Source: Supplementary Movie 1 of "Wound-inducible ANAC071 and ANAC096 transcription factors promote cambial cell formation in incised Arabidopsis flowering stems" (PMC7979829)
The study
The authors cut partway through flowering stems of Arabidopsis thaliana and study how the wounded tissue responds, and whether the plant-specific transcription factors ANAC071 and ANAC096 play a part.

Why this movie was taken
It is part of the basic description of the stem after wounding, seen from outside. In the paper's method, a mature flowering stem is cut with a microsurgical knife about 3 cm from its base, to half its diameter, and the plant is kept growing. Genotype is not stated for the movie; probably wild type (Columbia-0). It is an ordinary colour camera view with no fluorescent marker or stain described. Single panel. The stem's apex is presumably towards the top, but this is not labelled. Filmed for 7 days, stated interval 30 min; the file has only 168 frames, so the true spacing between frames is unsure. The bar below is marked 0, 1, 3, 5, 7, presumably days after incision; the marks are not evenly spaced. No scale bar.

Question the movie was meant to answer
Does the outer shape of the stem around the cut change over 7 days, and if so, where and when?

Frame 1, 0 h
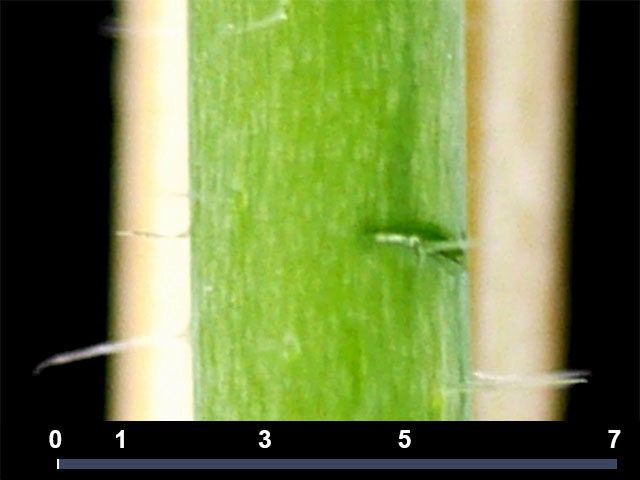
The inflorescence stem of Arabidopsis carries water up through xylem and sugars through phloem, in a ring of vascular bundles joined by interfascicular tissue. Inside the ring lies soft pith, and outside it lie green cortex and a waxy epidermis, here bearing a few trichomes. Auxin from the shoot apex moves rootward, mainly through cells along the vascular tissue, so a half-depth cut severs this stream on one flank while the intact flank keeps the shoot supplied. In earlier work on cut Arabidopsis stems, auxin built up above the cut and fell below it, and pith and vascular cells resumed division within days, partly through ANAC071. The two sides of the wound may therefore behave differently, and the movie asks whether that reaches the stem's outline.

At 0 h the stem is freshly wounded and shows no growth response. The incision enters from one flank as a narrow, slightly gaping slit with a pale torn sliver, probably exposed inner tissue or a lifted strip of epidermis. A darker band of tissue runs up from the slit, probably cortex whose air spaces are flooded with sap. The gape probably reflects release of the tension that the epidermis normally carries in such stems (PMC11976825). The flanks run nearly straight and the stem is about equally wide above and below the cut, which gives the baseline. Only the surface is visible, so vascular and pith damage must be inferred.

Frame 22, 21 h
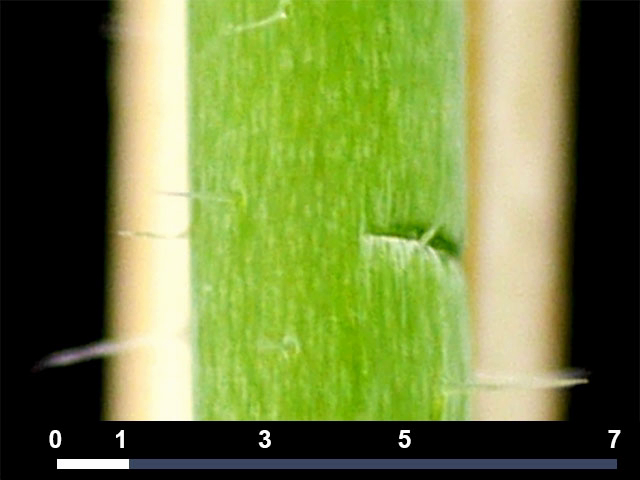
The stem's first response looks like water loss and mechanical relaxation rather than growth, and most of it is over within about an hour. By the next frame the darker band above the cut has cleared, its sap probably reabsorbed or evaporated, the lower lip has dropped inward at the flank by 2 to 3% of the stem's width, and the torn sliver has swung up across the gap. Pale lengthwise streaks then strengthen along the lower edge until about 20 h. Severed cells there have probably lost turgor and dried, perhaps letting air in under the epidermis.

Just past the day 1 mark the outline is still unchanged: the wounded flank has not moved measurably above or below the cut. Fine ridges on the wounded half of the face above the cut may have begun to shift slightly toward that flank, a possible first hint of sideways expansion. In decapitated, weight-loaded Arabidopsis stems the DR5 auxin reporter was active both above and below a cut during the first 24 h (PMC5030676), and in other cut stems ANAC071 was induced within about this first day. Such signalling could be under way here, but has not yet altered the outline.

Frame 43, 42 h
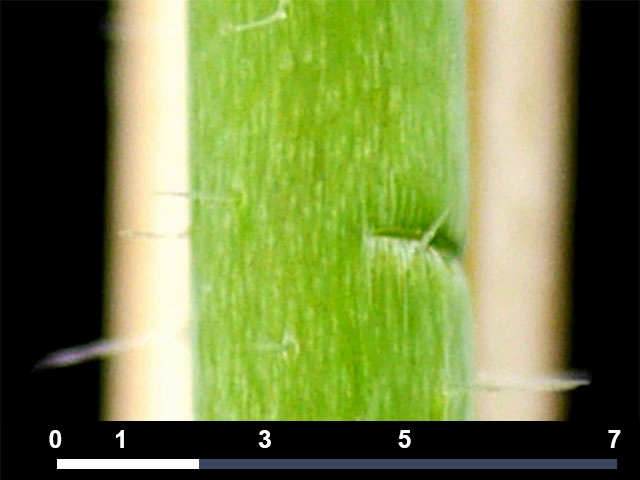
The stem has begun to swell on the wounded flank, and it does so on both sides of the cut. From about 25 to 35 h the flank moves outward above and below the slit alike, reaching nearly 1% of the stem's width by now, while the intact flank stays put. Fine epidermal ridges on the severed half of the face spread toward the wounded flank, whereas ridges beyond the slit's closed end do not move. Tissue in the severed sector is therefore probably expanding sideways, through cell enlargement, early division or both. The lips also draw slightly apart lengthwise, so the gap gapes a little more; release from the neighbouring column of tissue may contribute.

Just above the cut, a band of epidermis deepens in tone from about 30 h, probably because the swelling lip slopes more steeply into the wound. Farther up, the face takes on the first faint dull streaks by about 42 h, perhaps early pigment, with hardly any change yet below.

In weight-loaded stems the DR5 auxin reporter, at first active on both sides of a cut, became concentrated along the upper edge over the next 48 h (PMC5030676). In earlier work pith cells divided over roughly days 3 to 7, so division inside would not show yet.

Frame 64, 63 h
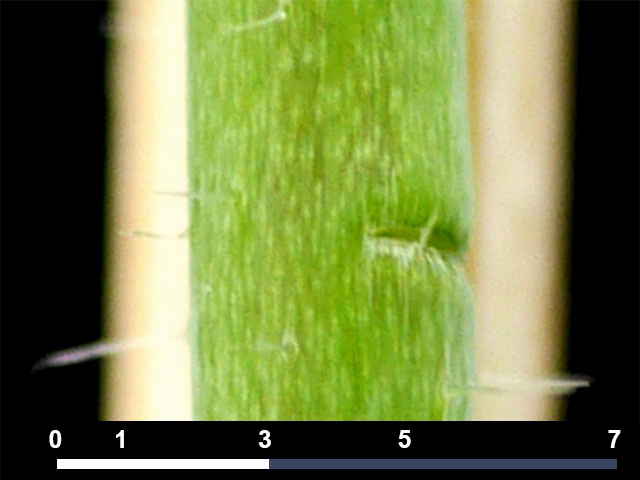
The stem swells at its fastest so far, still about equally above and below the cut. Between 42 and 63 h the wounded flank moves out by roughly a further 1.8% of the stem's width on each side, to nearly 3% in all, while the intact flank stays straight. Ridges on the severed half of the face keep spreading sideways, and ridges beyond the slit's closed end stay still, so the severed sector itself is widening; curled lips alone would not reach so far from the edge. Enlarging cortical cells or divisions beneath are likely. Auxin held above the cut cannot be the whole cause, since the lower side responds too; wound signals or release of tissue constraint probably contribute.

The lips move farther apart lengthwise, opening the slit and showing more of its inner wall, and the torn sliver stands more upright. No tissue bridges the gap.

Cells above the cut, and inward of its closed end, strengthen a dull, streaky tinge, and tissue just below the lower lip follows from about 50 to 56 h. Anthocyanin is the likely pigment. Sucrose strongly induces the anthocyanin regulator PAP1 in Arabidopsis seedlings (PMC4889055), so sugar backing up above severed phloem would explain the earlier start there, with wound or water stress acting on both sides. Chlorophyll loss could add to it.

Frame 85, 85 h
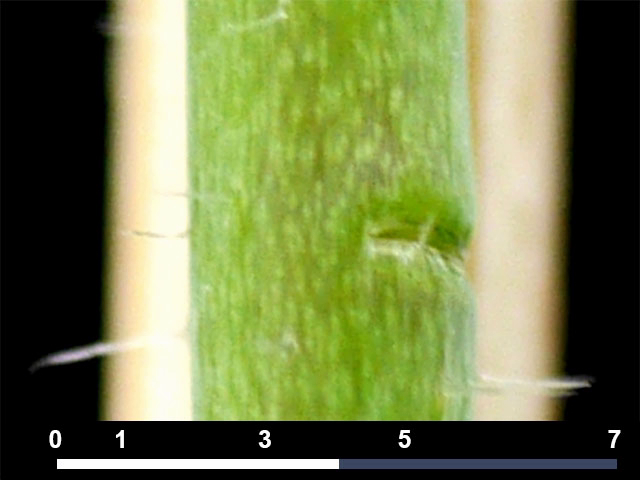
The stem's swelling now becomes asymmetric, with the shootward side pulling ahead. Between 63 and 85 h, near day 4, the flank gains about another 1% of the stem's width above the cut and somewhat less below, so the upper lip forms a visible shoulder while the lower flank bulges more gently beneath its sloping lip. The intact flank stays straight. Auxin held up above the severed tissue is a plausible driver of the extra growth: in weight-loaded stems the DR5 auxin reporter was highest above and around the cut from day 3 and absent below it (PMC5030676). Neither auxin nor dividing cells can be seen here, so enlarging cortex and hidden division remain alternatives.

The streaky tinge, probably anthocyanin, strengthens both above and below the cut, a little behind on the lower side, so sugar backing up above severed phloem cannot be the whole explanation; local wound or water stress probably contributes. The smooth band bordering the upper lip stays greener than its surroundings. Those cells may be expanding or simply responding differently.

The lips continue to part slightly, and the slit has no visible tissue bridging it.

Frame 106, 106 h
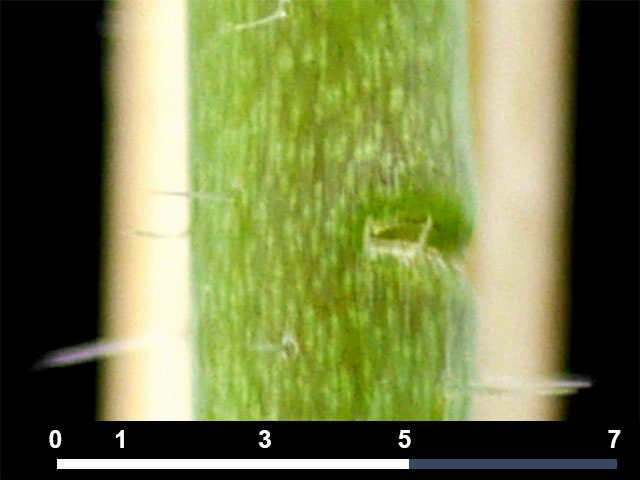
The stem keeps swelling on the wounded flank, mostly before about 95 h, and the shootward side draws further ahead. Just past the day 5 mark the flank stands out by nearly 5% of the stem's width above the cut, against a little under 4% below, while the intact flank stays straight. The upper bulge tapers toward the shoot along the rest of the visible stem, and ridges across the severed half of the face have spread apart, so tissue in that sector has widened; curling of the cut edge alone does not explain it. Cortical enlargement or divisions beneath, with auxin held up above the cut, remain likely.

The epidermis on both sides has also drawn back lengthwise from the cut, farther above than below, and the gap is now about twice as tall as on day 1. Trichomes on the face away from the wounded flank keep their spacing, so this mature stem is not measurably elongating and any shape change is local.

The dull, streaky tinge, probably anthocyanin, strengthens steadily on both sides of the wound and across much of the face, favouring a broader stress or sugar response. The band bordering the upper lip remains greener, though it too is losing some of its green. The slit has no visible bridge; in earlier work pith division was under way by this stage, but here it would be hidden.

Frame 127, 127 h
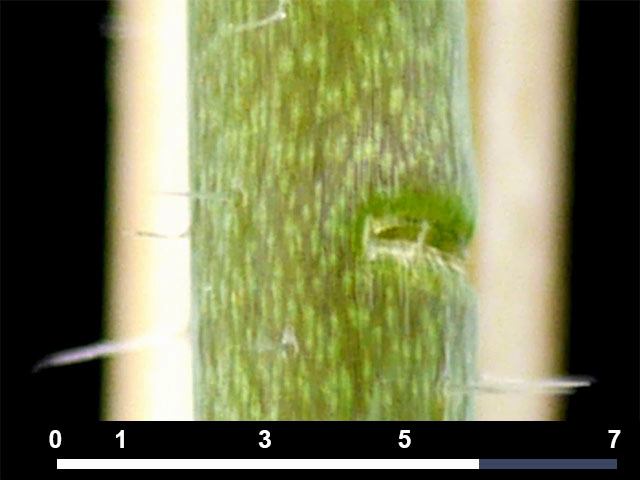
The stem's pigment response now spreads across to the uncut side, while the swelling of the wounded flank slows. Tissue along the intact flank, still fairly bright green at 106 h, dulls through to 127 h, leaving green flecks, perhaps beneath stomata. The camera's colour balance turns slightly bluer at about the same time and exaggerates the greyness, but the dulling remains when judged against the support behind. Such spread points beyond sugar trapped above severed phloem: anthocyanin from a stem-wide stress or light response is likely, with chlorophyll loss or ageing also possible.

The flank gains only about half a percent of the stem's width, to about 5% above the cut and 4% below. Cell enlargement or division has therefore probably passed its peak, even if auxin is still held up on the shootward side. The upper lip keeps its green band and forms a smooth, round shoulder. The severed edge of the lower lip is pale and sloping, but a yellow-green rim now stands out just beneath it, so tissue on both wound edges escapes the full dulling, more strongly above. The uncut flank stays straight, and the gaping slit has no visible bridge; any pith or vascular repair is hidden.

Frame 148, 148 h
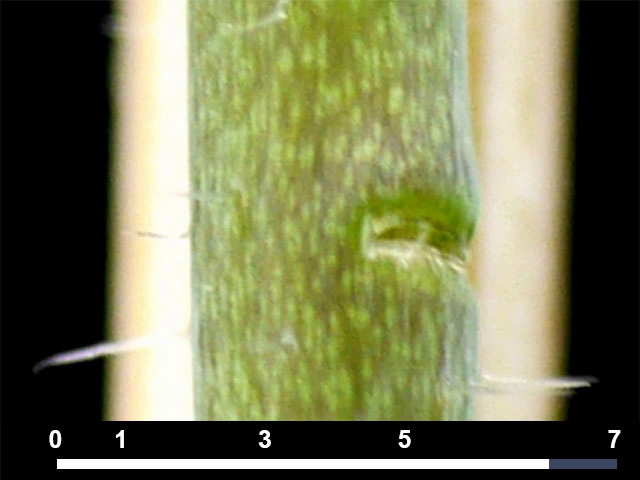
The stem is settling toward a steady state: the wounded flank still creeps outward by about half a percent of the stem's width above the cut and less below, with no new burst of growth. The shoulder now stands out by between 5 and 6%, the flank below by about 4%, and the lower lip still slopes inward between them. Radial enlargement has therefore slowed strongly, even if auxin is still held up on the shootward side.

The upper band remains smoother and greener than its surroundings but drifts toward olive, so its cells are not wholly exempt from the pigment change. It lies on the swollen lip. Swollen cortical cells may have closed the air spaces that scatter light, or stretching may have thinned the wax; both are guesses. The severed edge of the lower lip stays pale and dry-looking, with the weaker yellow-green rim beneath it. Tissue beyond keeps its dull tinge, which deepens only slightly.

The slit gapes without a visible bridge. In earlier work pith tissue had largely rejoined by about day 7, so repair may be advanced inside while the surface stays unsealed.

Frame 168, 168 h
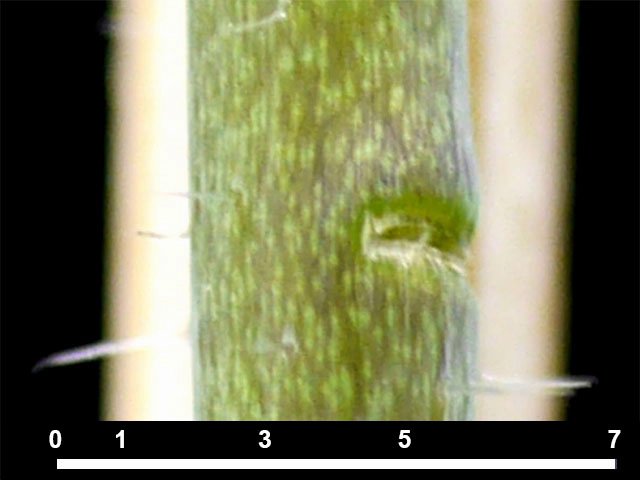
The stem ends the week holding its wound response rather than adding to it. Between 148 h and 168 h the wounded flank does not move measurably above or below the cut, and small differences in the upper lip and torn sliver come and go with focus. The intact flank stays straight and trichomes on the face keep their spacing, so the stem still is not elongating. The epidermis just above the green band is perhaps slightly greyer-purple, consistent with anthocyanin persisting there, and the band itself turns a little more olive.

Over 7 days, then, the outline changes only on the wounded flank. It swells on both sides of the cut from between day 1 and day 2, equally at first; the shootward side pulls ahead from about day 3 to 4, ending near 6% of the stem's width against about 4% below. The lead of the upper side fits auxin held up there, while the early, two-sided part suggests a wound or mechanical response as well. Enlarging cortex or cambium-like divisions beneath could each push the flank outward, and a surface view cannot separate them. The lips part instead of closing, so any rejoining of pith or vascular tissue is internal and needs sections to show.

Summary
An Arabidopsis flowering stem moves auxin rootward and sugars through phloem, so a half-depth cut interrupts both on one flank while the intact flank keeps the shoot supplied. Within about the first hour the stem mainly relaxes and dries: a dark band, probably sap-flooded cortex, clears and the lower lip drops inward. The outline then stays still until about 25 to 35 h, when the wounded flank starts to swell both above and below the cut. The two sides keep pace to about 63 h, at nearly 3% of the stem's width; the upper side then pulls ahead, and growth slows after about 95 to 115 h. Meanwhile the lips draw apart and the slit gapes wider. A dull, streaky tinge, probably anthocyanin, appears faintly above the cut by about 42 h, below it from about 50 to 56 h, and on the intact side between 106 and 127 h. Local cell enlargement or hidden division, supported above the cut by held-up auxin, could cause the swelling; the movie shows neither auxin nor cells. Internal repair, known from other work, is not visible.

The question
Yes, the outer shape changes, on the cut flank only, on both sides of the incision. Swelling is absent at 21 h, just under 1% of the stem's width at 42 h, nearly 3% at 63 h on each side, and then unequal: nearly 5% above and under 4% below at 106 h, near 6% and 4% at 168 h. It peaks close to the cut and tapers away along the stem, with the lower lip itself sloping inward. Surface ridges spread sideways only in the severed half of the face, so this is widening of that sector rather than curling of the lips alone. The intact flank stays straight and face trichomes keep their spacing. The movie answers where and when fairly well, though the day marks differ from the frame-derived hours by up to most of a day. It shows one stem, without a scale or uncut control.

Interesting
First, the swelling starts on both sides and becomes one-sided only later. In weight-loaded, decapitated stems the DR5 auxin reporter was active above and below a cut during the first 24 h, then became concentrated above and around it from day 3 (PMC5030676), a similar order. The growth pattern is clear; the link to auxin is a guess. DR5 imaging with outline tracking, auxin transport inhibitor (NPA), decapitation with auxin replacement, and anac071 anac096 mutants would test it.

Second, a greener band borders the upper lip and the slit's closed end, with a weaker yellow-green rim below the lower lip, while surrounding tissue dulls. Its cells may have lost pigment competence, reopened growth, or closed their air spaces. The pattern is clear, though the band itself slowly turns olive; the cause is uncertain. The dulling starts above the cut and later reaches the intact side, which could be sugar-induced anthocyanin followed by a stem-wide light, stress or ageing response. Sections, pigment extraction, uncut controls, anthocyanin-deficient tt mutants and sugar assays would help.

Third, the wound surface opens rather than closes: the epidermis draws back lengthwise from the cut while the same tissue widens. Internal rejoining may therefore not require surface closure. Released tissue tension or cells growing sideways instead of lengthwise could do this. The gaping is clear, but internal repair is unseen; sections over time would show it.

